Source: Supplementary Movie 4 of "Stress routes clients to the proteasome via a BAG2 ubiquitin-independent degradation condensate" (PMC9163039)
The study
The authors use live imaging of tagged proteins in human cell lines to ask how BAG2, a partner of the chaperone Hsp70, is organised inside cells, how stress affects this, and what BAG2 does with client proteins such as Tau, a microtubule-binding protein.

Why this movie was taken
It is part of the work on BAG2 and its client Tau. Live SH-SY5Y human neuroblastoma cells were transiently transfected with clover-BAG2 (green; printed as "Cover-BAG2") and ruby-Tau (red), which the authors use to show the microtubules. BAG2 can be spread diffusely or gathered in bodies the authors call condensates. No stress or drug is stated for this movie. Confocal imaging, single panel, rendered in Imaris blend mode (opacity applied to voxels, giving a 3D impression). The printed clock, read as h:mm:ss, runs from 0:00:00 to 1:23:03. Scale bar 2 µm. Whether the view stays on the same region throughout is not stated.

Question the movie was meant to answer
Where is BAG2 relative to the Tau-labelled microtubules, in what form, and does this change over time?

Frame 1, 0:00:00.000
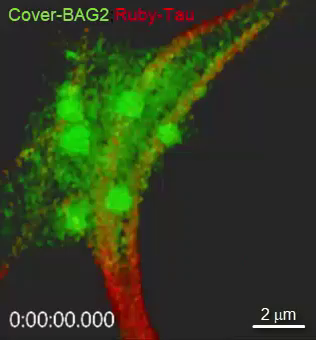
BAG2 is already in two forms in this SH-SY5Y cell: a fine, grainy pool throughout the cytoplasm and about six compact bodies, each roughly 1 µm across, which fit what the authors call condensates. No stress is stated, so overexpression may have helped them form.

From other work, BAG2 is a co-chaperone that promotes nucleotide exchange on Hsp70 and inhibits the ubiquitin ligase CHIP, steering clients such as Tau away from ubiquitination and, for Tau, toward ubiquitin-independent proteasomal degradation. Tau normally binds along microtubules, stabilising and bundling them. Here ruby-Tau marks thick bundles that fill one process, spread into the BAG2-rich cytoplasm and continue along both edges of a second, tapering extension. The movie asks whether BAG2 bodies stay associated with these tracks, move along them, or change by fusing, growing or dissolving.

At the start, one body abuts the Tau bundle at the cell margin and another sits where bundles converge into the thick process; others lie farther from strong Tau signal. Tau dominates that process while BAG2 is sparse there, so BAG2 does not simply coat every microtubule. Because opaque rendering can hide Tau behind or inside a body, apparent contact suggests proximity but does not establish binding, and motion cannot yet be judged.

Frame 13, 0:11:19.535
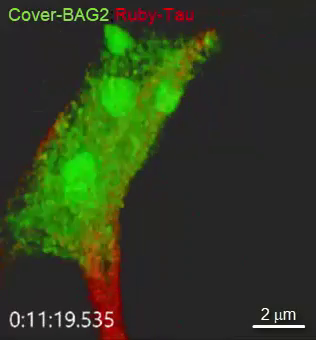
The cell is pulling in its tapering extension and its BAG2 bodies are rearranging, but BAG2 remains condensed. The extension, whose tip first reached the limit of the view, shortens by at least 3 µm to a blunt stub, and its two Tau-lined edges close into one broad band as the cytoplasm narrows, probably through cortical actomyosin contraction and sliding or bending of the microtubule bundles. Tilt or movement out of the imaged volume could contribute.

The bodies change neighbours between successive time points, so they are mobile rather than locked to one site on a Tau bundle. Some of that movement is probably carriage by the contracting cytoplasm. About four large bodies now stand out, including a roughly 1.3 µm round one and an elongated one that may be two joined or overlapping; fusion is possible, but no merger can be followed.

One body again lies beside the marginal Tau band, though it need not be the original one. The thick process stays Tau-rich and free of visible BAG2 bodies.

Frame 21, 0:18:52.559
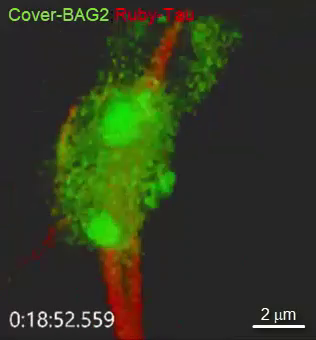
The cell is gathering its BAG2-rich cytoplasm into a shorter, rounder mass while Tau-marked microtubule bundles persist outside it. Cytoplasm withdraws from one lower corner, leaving a thin Tau strand, and a Tau bundle now stands bare between thin, BAG2-grainy lobes at the far end. Stiff, Tau-stabilised bundles probably resist the cortical contraction that moves the cytoplasm. That bundle and one lobe reach as far as before or farther, so the earlier shortening was not steady retraction.

BAG2 bodies keep rearranging. By 15:06 two sit near the mouth of the thick process; from 16:02 one round body, about 1.3 µm across, dominates there and remains, perhaps held where bundles crowd the entrance. At 16:02 two or three touch at the far end; by 18:52 one larger body, about 1.5 µm, lies nearby. Coalescence would fit liquid-like condensates, but overlap or movement in depth could look the same. Large bodies still do not enter the process.

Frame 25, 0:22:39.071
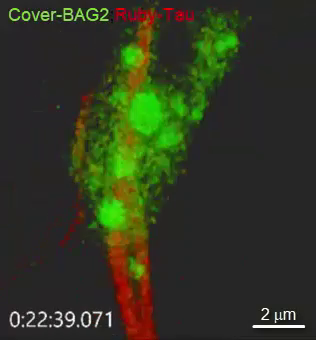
BAG2 now occupies more separate bodies, several strung along one Tau-marked bundle that can be followed from the far end into the thick process. By 20:45 compact bodies stand out in both formerly grainy lobes, and by 22:39 one abuts the far bundle, others lie along its central stretch, and one remains at the process mouth. New condensation from the fine pool, splitting of larger bodies, or movement into view could each explain the higher count.

The largest body, still over 1 µm across, lies on one side of the bundle at 20:45 and the other at 22:39. If it is the same body, either it passed over or under the bundle or the bundle swung across it, arguing against a fixed attachment.

A body about 0.5 µm across now sits inside the process, between its two Tau strands, so the process no longer excludes BAG2 bodies. Crowded bundles may admit small bodies more easily than large ones; motor transport is possible, but its entry was not seen.

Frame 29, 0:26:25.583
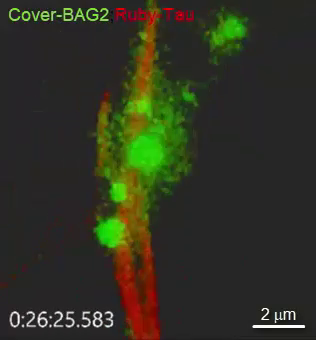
The cell keeps withdrawing BAG2-rich cytoplasm toward the Tau-marked core. The far lobe thins by 24:32, and by 26:25 it is a small patch around one BAG2 body, with no visible bridge to the main mass. A neck too thin to detect may remain, so severing is not shown. The marginal Tau strand also ends nearly 1 µm closer to the persistent central bundle, as expected if contraction draws in the cell edge.

If it is the same body, the largest BAG2 condensate swells from about 1.4 to 1.7 µm beside the bundle, then shifts nearly 2 µm toward the process and lies over the bundle at about 1.4 µm. Absorbing and shedding material, or changing depth, could explain this. At the process mouth, an elongated body gives way to a larger and a smaller round one; splitting or arrival of a neighbour both fit.

The small body inside the process fades in place and disappears by 26:25, which gives no support for steady motor transport. It may have dissolved or left the imaged volume.

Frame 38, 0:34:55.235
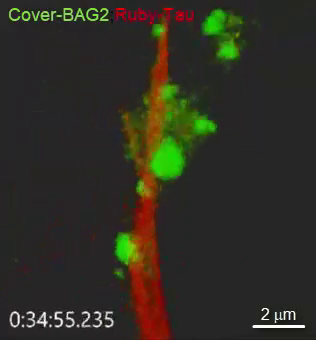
The cell is losing fine cytoplasmic BAG2 from this region faster than it loses condensates, so compact bodies now hold about 70% of the visible BAG2. From 28:18 the grainy cytoplasm thins, leaving a small web beside a cleaner Tau bundle; by 34:55 the far patch contains two bodies. Condensation alone does not explain this, because the bodies have not taken up the missing BAG2: their total signal falls by about a quarter, and the largest shrinks by roughly a tenth to a fifth in diameter. Withdrawal of cytoplasm from the imaged region is likelier, perhaps with condensates giving up BAG2 as the pool around them falls. Turnover, or signal dropping below the rendering threshold, could contribute.

The central Tau bundle shifts sideways by about 0.6 µm, and the large body, its small neighbour and the mouth body shift similarly. This co-movement fits tethering, shared confinement or drift of the whole cell. The large body changes from round to tapered, and a small neighbour touching it at 30:12 is gone by 32:05; since the large body gained nothing, the neighbour more likely moved off than fused. The marginal Tau strand now converges on the bundle, and the process's two strands look like one band, through bundling or rotation.

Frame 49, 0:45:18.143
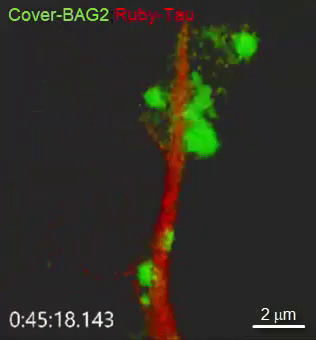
BAG2 bodies are meeting beside the central Tau bundle, but no lasting merger between them is shown. In the far patch, two bodies give way by 37:45 to one irregular body with a small one beside it; the irregular body is round and about 0.9 µm across by 41:31. This fits coalescence followed by surface-tension rounding, although the joining itself was missed. Between 42:28 and 45:18 a lobed chain nearly 2 µm long appears against the largest body. Its lobes have not rounded up, so the bodies may be freshly touching, slow to fuse, or only overlapping in depth.

From 38:41 the largest body and the Tau fork beside it move away from the process-mouth body, widening that gap from 3.5 to 5.6 µm, while a small body, if the same one, moves along with the mouth body and stays roughly 2 µm from it. The earlier co-movement was therefore not a lasting common tether; local cytoplasmic flow or bundle sliding could separate them.

The Tau-marked lower process narrows from about 1.2 to 0.6 µm while its Tau signal stays equally strong, which fits tighter packing, rotation or fewer microtubules better than fading. Grains now nearly span from bundle to far patch, favouring an undetected connection over severing.

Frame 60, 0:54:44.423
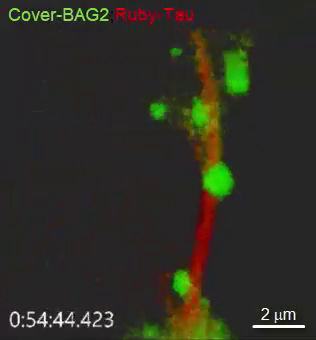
BAG2 bodies part at one place and probably join at another. The lobed chain comes apart instead of rounding into its large neighbour: by 49:04 the pair are separated along the Tau bundle, so this was transient contact or overlap in depth. Separate bodies then flank the bundle. Nearer the far end, two bodies lying about 1.4 µm apart at 50:01 are replaced at 52:51 by one elongated body whose size matches the two combined. That fits a merger, although the body looks like an elongated block at 54:44, perhaps through movement during the scan, and overlap in depth remains possible.

The large body becomes rounder but shrinks from about 1.3 to 1.1 µm. From 46:14 it closes on the process-mouth body, narrowing their gap from nearly 6 to 4.2 µm and passing the Tau fork. It apparently slips along the bundle, at about 0.2 µm per minute. Motor-driven cargoes typically move at 0.2 to 1.5 µm per second [PMC11130734], so cytoplasmic flow or weak, breakable attachment is likelier than a continuous run.

Grainy BAG2 now surrounds the thick process's base, where Tau had dominated. Inflow, shortening of the process, or BAG2-rich cytoplasm shifting into view would explain it; the bundle itself swings sideways by about 1.5 µm.

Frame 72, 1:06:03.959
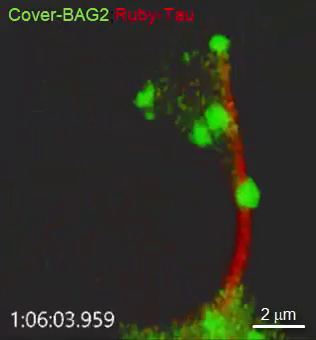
The largest BAG2 body now behaves as if coupled to the Tau bundle: it keeps to the same edge and stays roughly 5.5 µm from the bundle's far end while both swing sideways by about 1.1 µm. Weak adhesion or shared cytoplasmic confinement could couple them. The body also keeps shrinking, from about 1.1 to 0.9 µm, as if giving up BAG2 to its thinned surroundings; a change in depth could contribute. The bundle's lower stretch curves, probably as shifting cytoplasm loads these stiff, bundled microtubules.

The mouth body instead recedes into the BAG2-rich mass now covering the bundle's base, reopening the gap from 4.2 to about 5 µm, so the earlier approach did not continue.

The far block rounds to about 1 µm by 56:37, as a merged drop would, and the bundle and a body, probably the same one, cross by 1:00:24. It joins a cluster that alternates between one lobed mass and two bodies, ending as two. This favours repeated contact or overlap over completed fusion there. Another body caps the bundle's far end and reaches about 0.75 µm, perhaps by gathering BAG2 from nearby grains.

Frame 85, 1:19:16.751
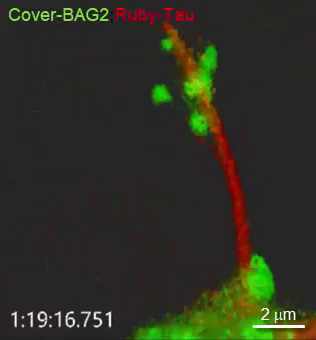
The coupling described in the last note was temporary: the largest BAG2 body holds its place until 1:11:43, then slides about 3 µm along the Tau bundle and meets the BAG2-rich mass at its base. It covers most of that distance by 1:16:27, at roughly 0.6 µm per minute. That is still far slower than typical motor runs, so cytoplasmic retraction or flow with breakable attachment fits better, although short motor runs could be hidden between time points. The bundle's far end does not draw back toward the base meanwhile, so the bundle is not simply hauling the body in. The body ends elongated, nearly 1.8 µm long; added material, deformation or overlap are all possible.

The far end swings sideways by about 2 µm while the bundle stays bowed. Its lower stretch straightens but the bend moves toward the far end, so the microtubules are still under load rather than springing straight. As it swings, it crosses a large far body, probably the same one, which then lies on its other edge. By 1:19:16 an irregular BAG2 mass straddles the bundle there, suggesting adhesion, crowding or breakup, though overlap remains possible.

Fine grains between the far bodies largely vanish by 1:12:40, while compact bodies persist. Condensation, cytoplasmic withdrawal or falling signal could each clear them.

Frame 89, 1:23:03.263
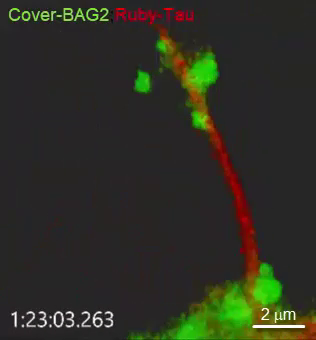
BAG2 is compacting again at both ends of the bare Tau bundle, and the far end gives another case that could be coalescence. By 1:20:13 the irregular mass and its upper lobe are replaced by one rounded body, about 1.0 by 1.3 µm, on one side of the bundle. Liquid-like fusion and rounding would fit, but the ragged shape could instead reflect movement during the scan. The body is lobed again and reaches over the bundle by 1:23:03, so lasting fusion remains unproven.

At the base, the elongated body rounds up, then shows a small lobe beside a sphere of about 1.1 µm. Two touching or overlapping bodies therefore explain its earlier length better than growth does.

One far body drifts about 0.8 µm, away from the bundle, while others stay beside it. The roughly 5 µm between the two groups stays Tau-rich and free of BAG2 bodies. Over the movie, BAG2 bodies contact and slip along Tau-marked microtubules without visibly coating them or staying fixed.

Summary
BAG2 helps Hsp70 handle clients such as Tau, while Tau binds and bundles microtubules. In this cell BAG2 forms a fine cytoplasmic pool and compact bodies about 0.5–1.7 µm across, both present at 0:00. By 11:20 the cell pulls in its tapering extension, and through 26:25 its BAG2-rich cytoplasm withdraws while the Tau-marked bundle persists, probably because stiff, Tau-stabilised microtubules resist the contraction. By 34:55 the fine pool has nearly gone and bodies hold about 70% of the visible BAG2. They have not absorbed the rest: the total signal in bodies also falls, and the largest shrinks from about 1.6 µm at 24:32 to 0.9 µm by 1:04. Withdrawal from the imaged region, with condensates perhaps giving up BAG2 to depleted surroundings, fits better than condensation; falling signal may contribute.

The bodies then touch, separate, sometimes apparently merge, and shift beside the bundle. The largest moves with the swinging bundle until about 1:11, then slides about 3 µm to its base, probably by cytoplasmic flow or retraction with breakable attachment. BAG2-rich cytoplasm appears at the base from about 46 minutes and may be the cell body or another part of the cell moving into the imaged region. At 1:23:03 bodies cluster at both ends of the bundle, with a Tau-rich, BAG2-poor stretch between.

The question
The movie answers partly. BAG2 is both diffuse and condensed at 0:00, with some bodies beside Tau bundles and others away from them. By 34:55 compact bodies dominate, several touching the bundle, because the diffuse pool left rather than because condensates grew. At 1:06:03 the largest abuts the bundle, and by 1:23:03 bodies sit at its two ends. BAG2 therefore appears next to Tau-labelled microtubules mainly as discrete bodies rather than a visible coat, and its form and position change over time. A thin coat is not excluded: in the same study's vinblastine movie, some clover-BAG2 follows fine filaments before they are lost, and bodies then become larger and more prominent. Diffuse BAG2 reappears at the base, so the shift is not uniform across the cell. The movie does not establish binding, Tau uptake or degradation, or completed fusion: opaque rendering hides depth, new images come only about every 2 minutes, identities are uncertain, and there is no matched control.

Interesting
1. One large body moves along the bundle at about 0.2–0.6 µm per minute, with pauses and reversible co-movement. This suggests weak adhesion plus cytoplasmic flow. Elsewhere BAG2 condenses along microtubule paths before gathering near the centrosome when the proteasome is inhibited [PMC13142436], so slow net motor transport remains possible. Confidence is moderate for slow displacement, low for mechanism. Fast volumetric tracking with a cytoplasmic marker, with and without motor or myosin II inhibitors, would separate these.

2. Bodies touch with different outcomes: the chain at 45:18 separates by 49:04, whereas two far bodies at 50:01 become one of matching combined size at 52:51, round by 56:37. In the study's movie of stable cells without added Tau, touching BAG2 granules merge and round over roughly 5–10 minutes, so the bodies can probably fuse, slowly, and the brief contacts here may simply be too short. Confidence is low, because overlap in depth could mimic contact. FRAP and faster, higher-resolution volumes would test it.

3. The Tau-marked bundle outlasts the cytoplasm around it, and its lower stretch narrows from about 1.2 µm at 34:55 to 0.6 µm by 45:18 without dimming. Microtubules may be lost or packed tighter, the bundle may have rotated, or a thinner segment may have moved into view. Confidence is low to moderate. A membrane marker, a tubulin label and a wider field, compared with cells lacking clover-BAG2 or ruby-Tau, would tell.

